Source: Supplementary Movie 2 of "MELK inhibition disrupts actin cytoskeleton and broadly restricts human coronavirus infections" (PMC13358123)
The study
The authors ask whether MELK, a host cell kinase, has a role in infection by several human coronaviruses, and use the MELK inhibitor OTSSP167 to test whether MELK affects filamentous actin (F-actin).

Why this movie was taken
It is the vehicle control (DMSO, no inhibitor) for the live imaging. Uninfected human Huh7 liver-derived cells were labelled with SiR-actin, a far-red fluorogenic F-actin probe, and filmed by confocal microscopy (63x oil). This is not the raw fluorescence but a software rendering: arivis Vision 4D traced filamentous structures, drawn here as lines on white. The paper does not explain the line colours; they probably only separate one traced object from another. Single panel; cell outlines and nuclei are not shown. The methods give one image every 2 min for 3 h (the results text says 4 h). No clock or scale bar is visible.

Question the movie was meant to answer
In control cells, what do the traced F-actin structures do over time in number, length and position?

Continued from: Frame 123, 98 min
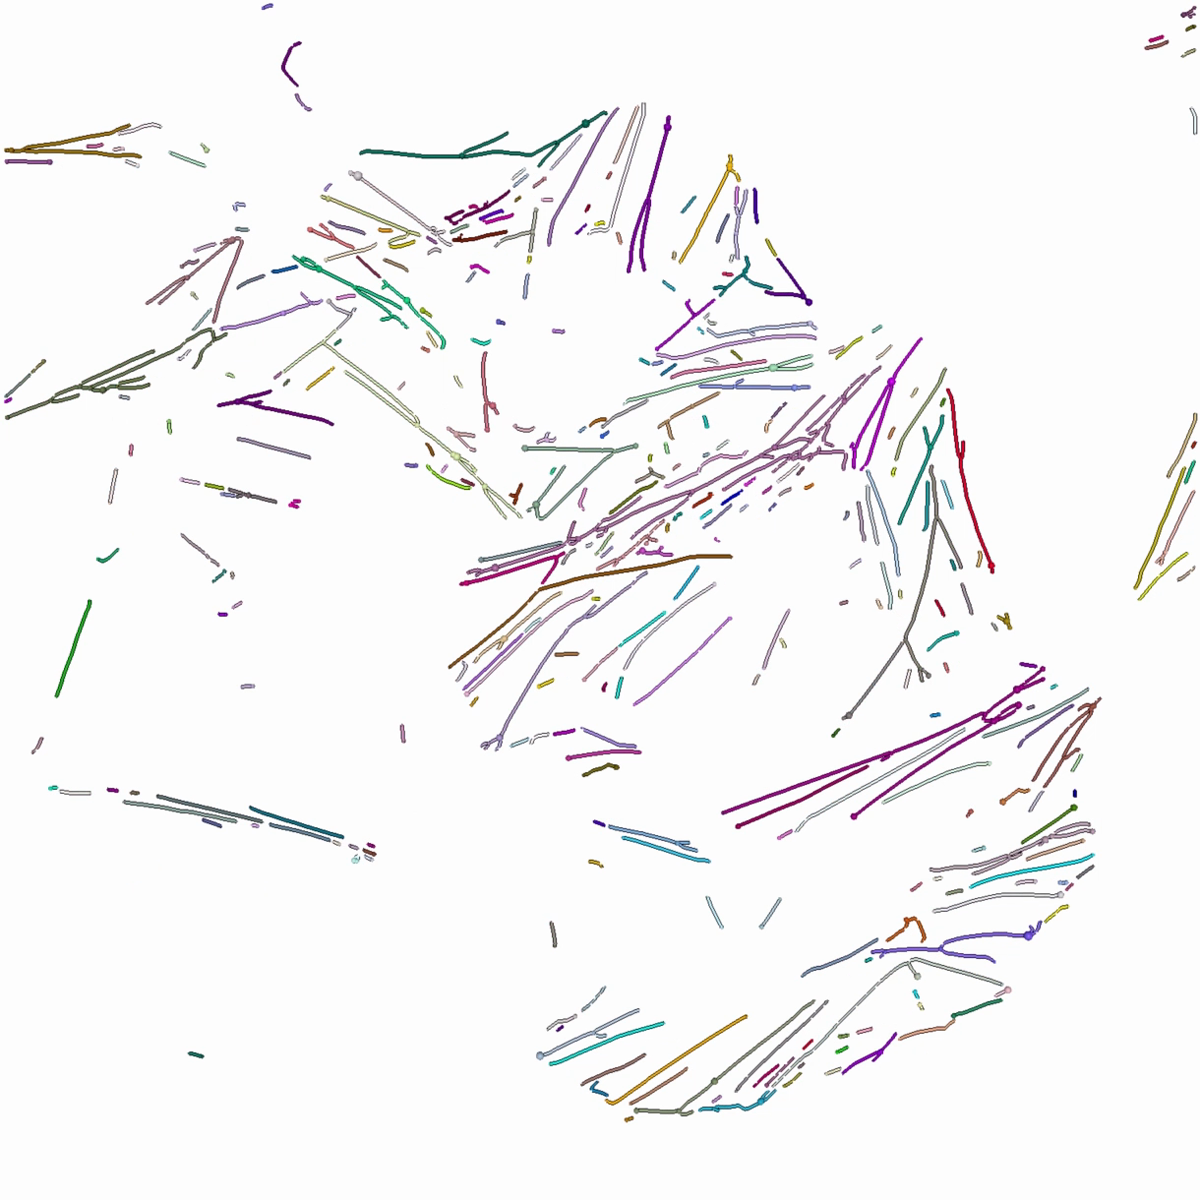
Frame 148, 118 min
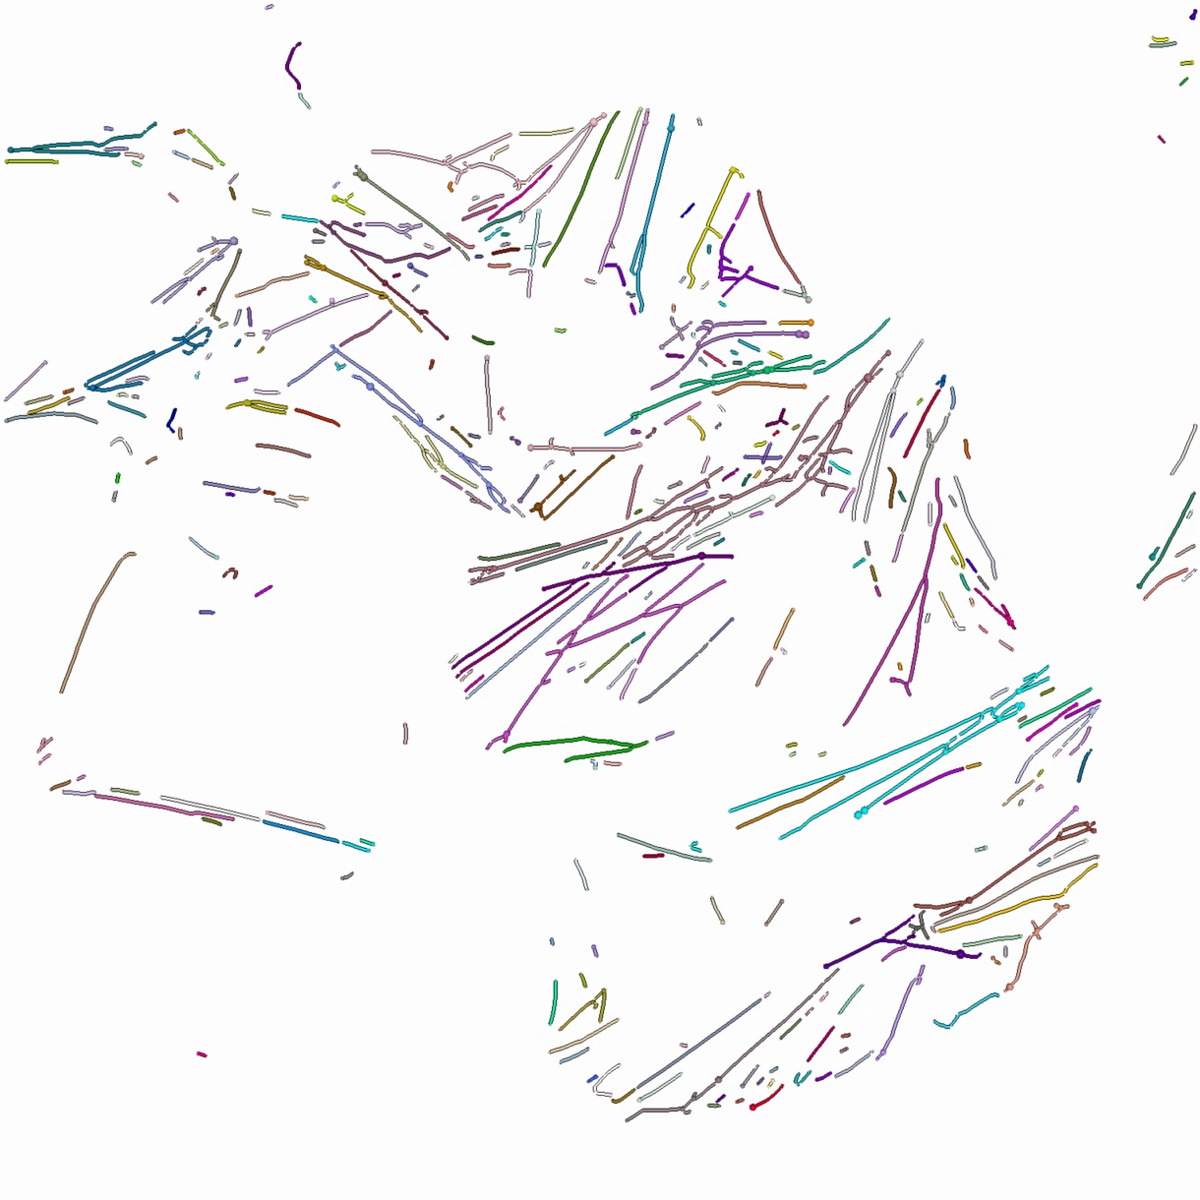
The upper cell now gives up its topmost edge bundle as a straight cable: its middle sags inward from about 106 min and is bent into a shallow V by 118 min, while both ends stay anchored. A taut bundle would not buckle this way, so it has probably slackened or been pulled inward by actin behind the edge. The upright bundles below the corner keep lengthening toward the cell interior, the longest to about 22 µm.

Beside that corner, separate pieces become one fibre by about 104 min and persist, probably a cell edge under tension. The lower members of the stacked parallel bundles join into a longer oblique strand, while the upper ones lose their inner ends. The central oblique strands endure.

Loss continues elsewhere: the right-hand edge bundle loses its upper half, and the parallel bundles at the lowest cell's left end give way to short, differently oriented pieces, perhaps because local tension or anchorage fell. The isolated left-side fibre is traced at its upper end again from about 112 min, but the unrendered film shows the fibre there throughout, so this is not regrowth.

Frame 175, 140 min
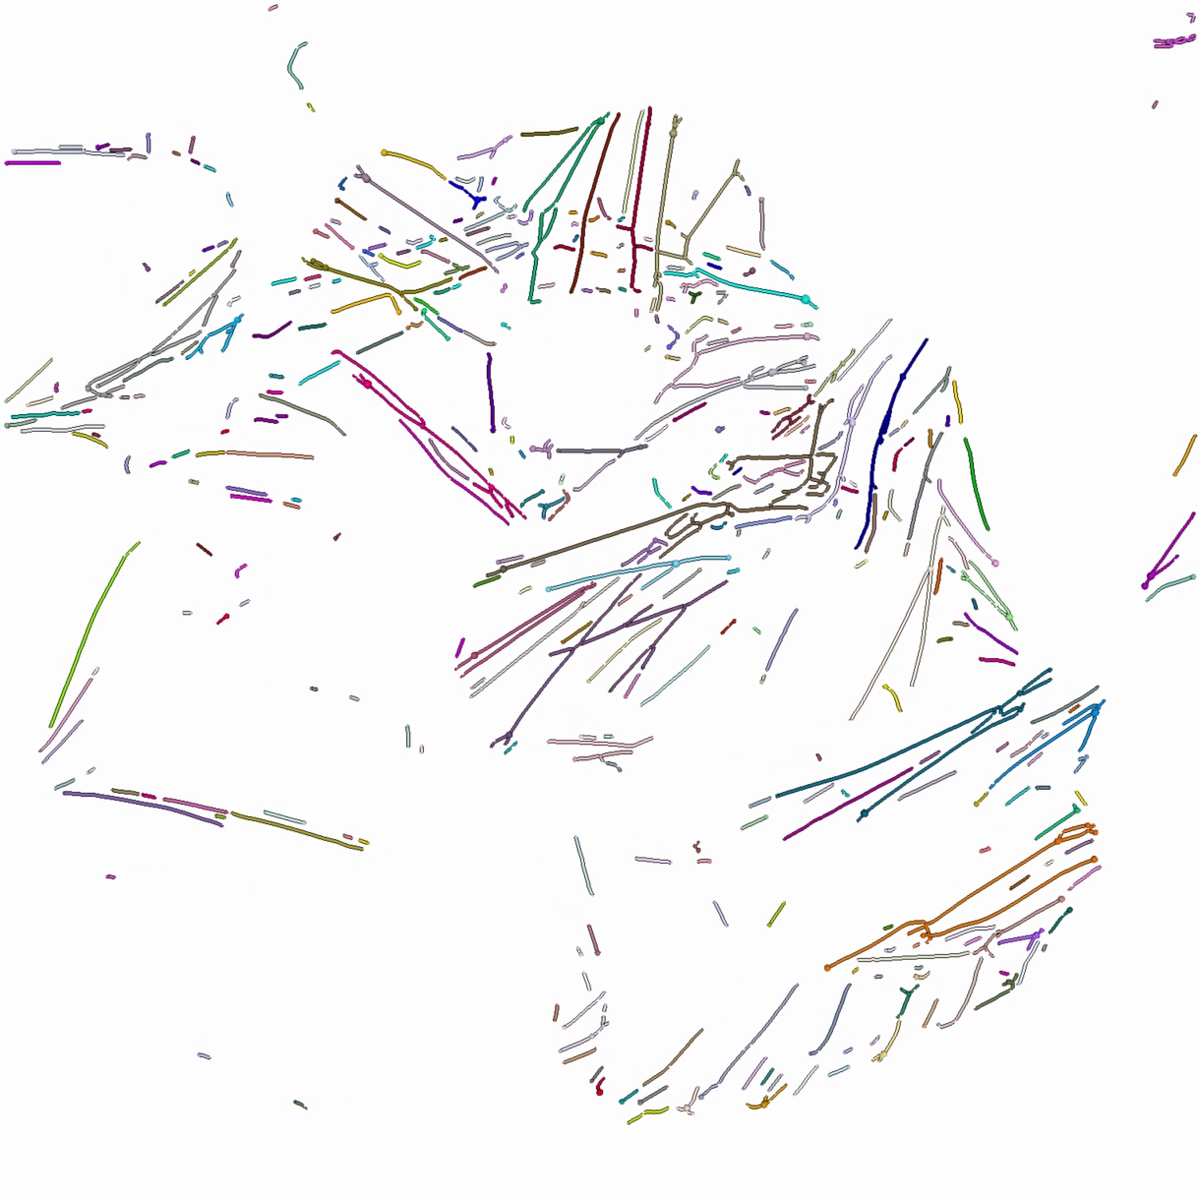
The upper cell now breaks its topmost edge bundle and moves the upright ones. The sagging topmost bundle, still one connected trace near the start of this interval, spans only about 14 µm by 120 min and 8 µm by 132 min; its middle sinks into the cell as broken pieces, while only short remnants mark the edge. The upright bundles below the corner keep their outer ends in place while their inner ends swing sideways, turning some 5-10° between about 120 and 140 min. That pivoting suggests firm outer adhesions and inner ends carried by actin flow or a shift in myosin II tension. Stage drift would have moved both ends, and the bundles elsewhere stay put. Beside them, the curved edge bundle loses its lower part, while a transverse strand is continuous from about 129 min and lasts to 140 min, perhaps taking over load.

The isolated left-side fibre extends at its lower end from about 133 min, nearly reaching the lower edge bundle. In the lowest cell, the two long lower strands shorten from about 129 min, and its total traced length is falling. The central oblique scaffold persists, although its branched upper arm becomes more fragmented, which thresholding could exaggerate.

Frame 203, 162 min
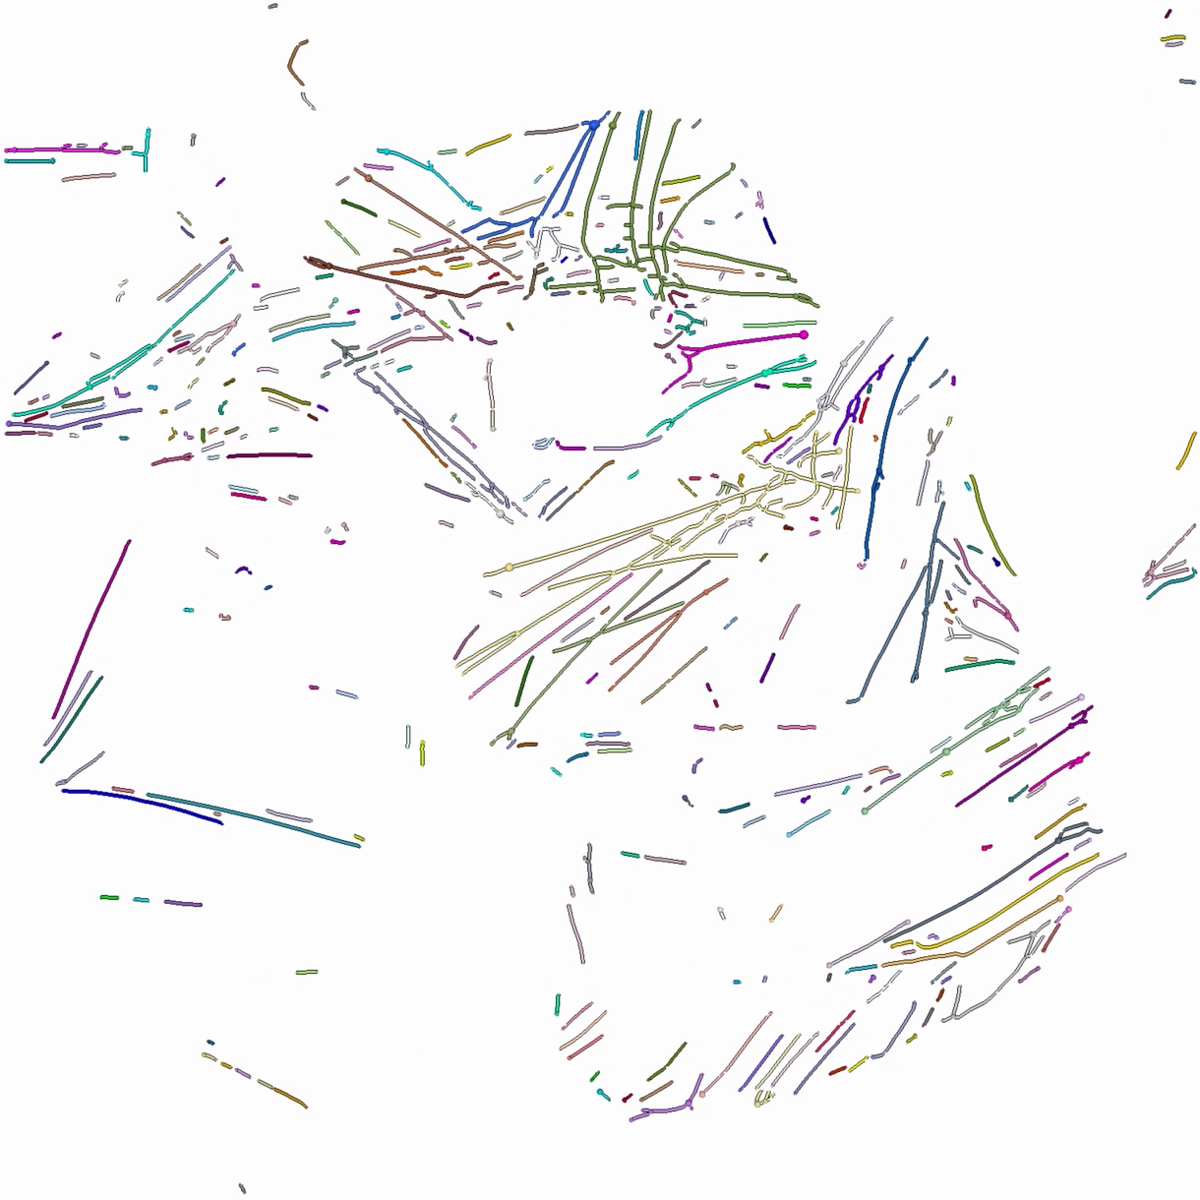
The upper cell is weaving its inward-pointing bundles together with transverse ones. Several short pieces in the upper-left mesh become longer aligned fibres by 158-162 min, and a second transverse strand forms above the first, so upright and transverse bundles now cross. This resembles the net of adhesion-anchored dorsal fibres and contractile transverse arcs described in U2OS cells (PMC4714978), though without myosin or adhesion markers the match is a guess.

The uprights under the corner have stopped swinging and begin to bend where they cross the transverse strands. The bundle anchored farther along the right margin still pivots: its outer end stays fixed while its inner end moves steadily toward its neighbour, leaning from about 36° to 50° off upright between 144 and 160 min. Contraction of the transverse strands could pull it.

In the middle cell the oblique strands simply persist. In the lowest cell, parallel bundles multiply along the lower margin, while the upper long strand loses its inner half. In the formerly empty lower-left area, a broken line recurs from about 144 min. The unrendered film shows a faint, slowly brightening bundle there, so this is an existing bundle crossing the tracing threshold rather than new assembly.

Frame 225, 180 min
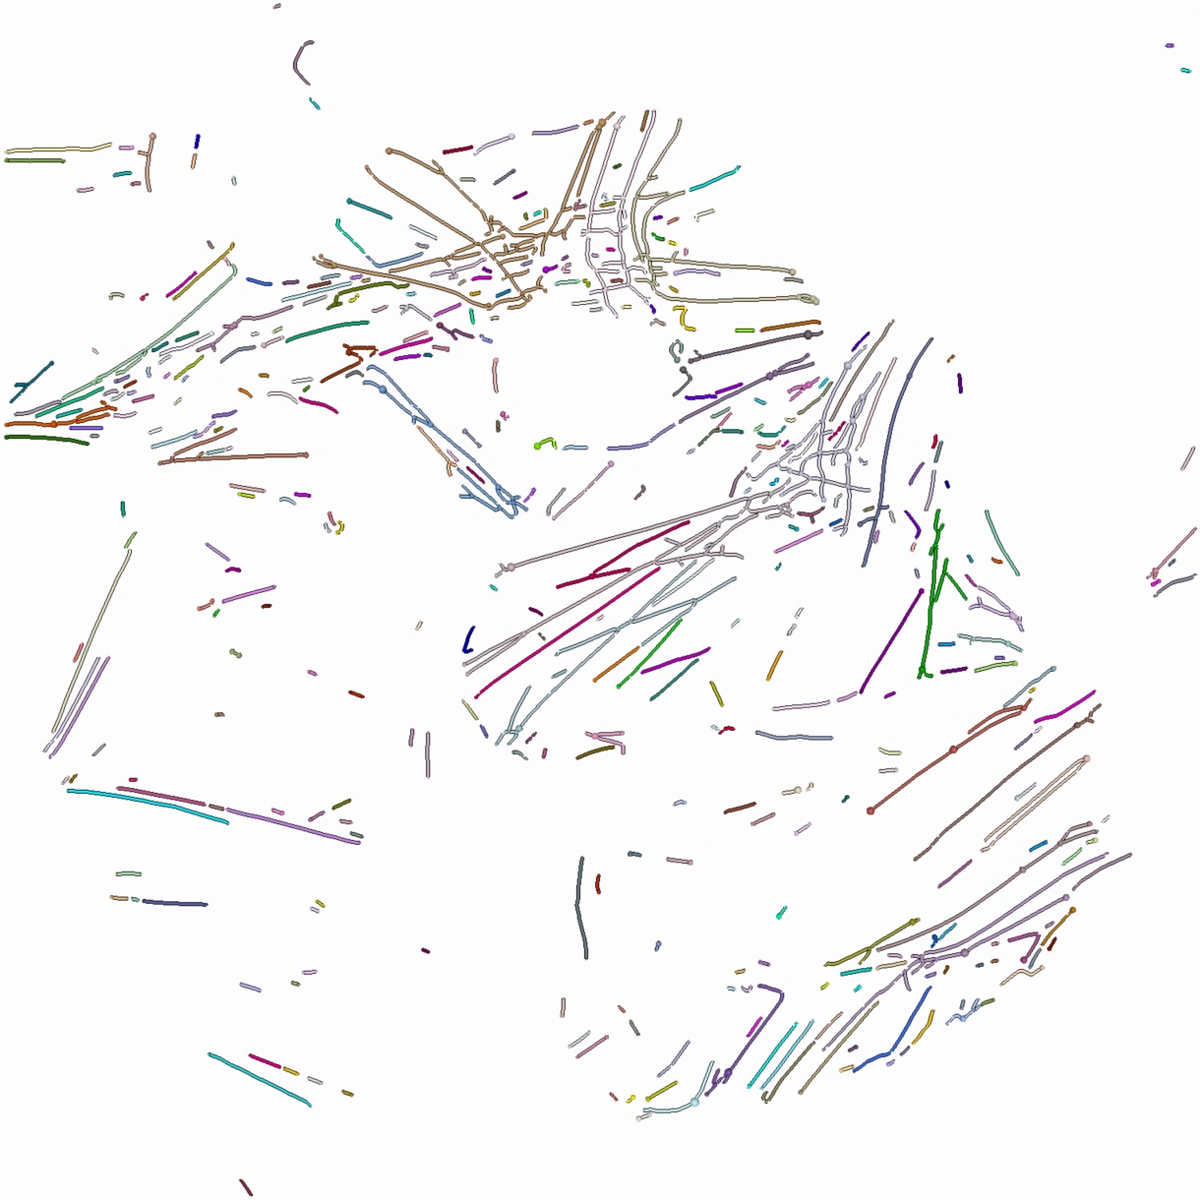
The control cells end the film still bending and joining bundles within a retained F-actin array, with no overall collapse. Below the upper corner, the upright bundles no longer swing as before: their outer halves tilt back by roughly 10° or more and their middles bow, while outer tips and innermost ends stay nearly still. The right-margin bundle leans further, to nearly 70° off upright, and from about 168 min it curves into the transverse strands, forming a smooth bend by 180 min. Load is probably being shared around the corner through myosin II and crosslinkers, with contraction of the transverse strands drawing the middles of the uprights together.

The strand along the lower side of the upper trace-free area links and unlinks its horizontal and oblique parts, much as before, so this is flicker at a dim junction rather than repair. In the upper part of the lowest cell, bundles near the right edge lengthen inward, while the upper part of one right-hand pair member is lost.

The lower-left line is mostly continuous from about 160 min and gains a parallel neighbour. This favours a real strengthening bundle over random flicker, though rising SiR-actin uptake in this dim cell remains possible. The DMSO baseline is therefore local turnover around persistent bundles.

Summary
Huh7 cells hold shape and tension with F-actin bundles that persist while their filaments are exchanged. From other systems, formins and Arp2/3 build filaments, myosin II and crosslinkers align them, and cofilin severs them; this movie shows only traced bundles. At 0 min the upper cell had long edge bundles meeting at corners and a dense branched array, the lower-right cell had parallel fibres, and the middle cell had few bundles. The first 40 min were net assembly: total traced length rose from about 1.4 to 2.2 mm, and the middle cell tripled its own, from about 190 to 570 µm by 56 min. Its oblique bundles joined from about 59 min and remained the main aligned scaffold to 180 min.

From then on total length held near 2.0-2.2 mm while bundles were redistributed. In the upper cell the dense array thinned to a few strands by 98 min, and the topmost bundle sagged inward from about 106 min and broke at about 115-130 min. Upright bundles grew inward from the same corner from about 50 min, swung sideways at about 120-145 min, then bowed where they crossed transverse strands. The lower-right cell lost about a third of its traced length between 36 and 180 min. What endures is mostly regional organisation, rather than every individual bundle.

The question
In these control cells, traced structures keep forming, lengthening and fragmenting, without general collapse. Number stays at about 250-300 separate traces throughout, with no clear trend. Total length rises by about 60% to 40 min and then holds, so early growth is lengthening and joining rather than more pieces; the median trace stays near 2 µm. Locally, the middle cell gains, the lower-right cell loses after 36 min, and the upper cell's topmost bundle and dense array give way to upright and transverse bundles. Position is stable after a shared drift of about 6 µm, mostly in the first hour, except for pivoting and bowing in the upper cell. Thresholding makes some dim fibres vanish and return: the left-side fibre and the link of the curved strand did so while still visible in the unrendered film. Rising SiR-actin uptake may add to the early gain but cannot explain it alone, since background did not rise in all cells. Alone, the movie says nothing about MELK or OTSSP167.

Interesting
First, the upper cell exchanges bundles along its edge for upright ones pointing inward, crossed by transverse strands (0, 98, 180 min). This resembles the dorsal fibres and transverse arcs of U2OS cells (PMC4714978), as if an edge under tension were becoming a spread lamella. I am confident of the rearrangement, less of the identity. Labelled myosin II and paxillin, with traction force microscopy, could test it: dorsal fibres should lack myosin.

Second, upright bundles move about fixed outer ends: those under the corner turn some 5-10° one way at about 120-140 min and tilt back after about 160 min, while the right-margin bundle leans from about 25° to nearly 70° by 176 min. Contraction of the crossing strands could pull them. I am confident of the movement, unsure of the force. Actin speckle tracking and mild myosin II inhibition would test it.

Third, neighbouring cells in the same dish differ: the middle cell builds its array as the film starts, whereas the lower-right cell later loses bundles. Recovery from handling or staining, or force passed across junctions, could explain this. I am unsure which. Imaging from before probe addition, an independent actin label and laser severing at the shared border would separate them.

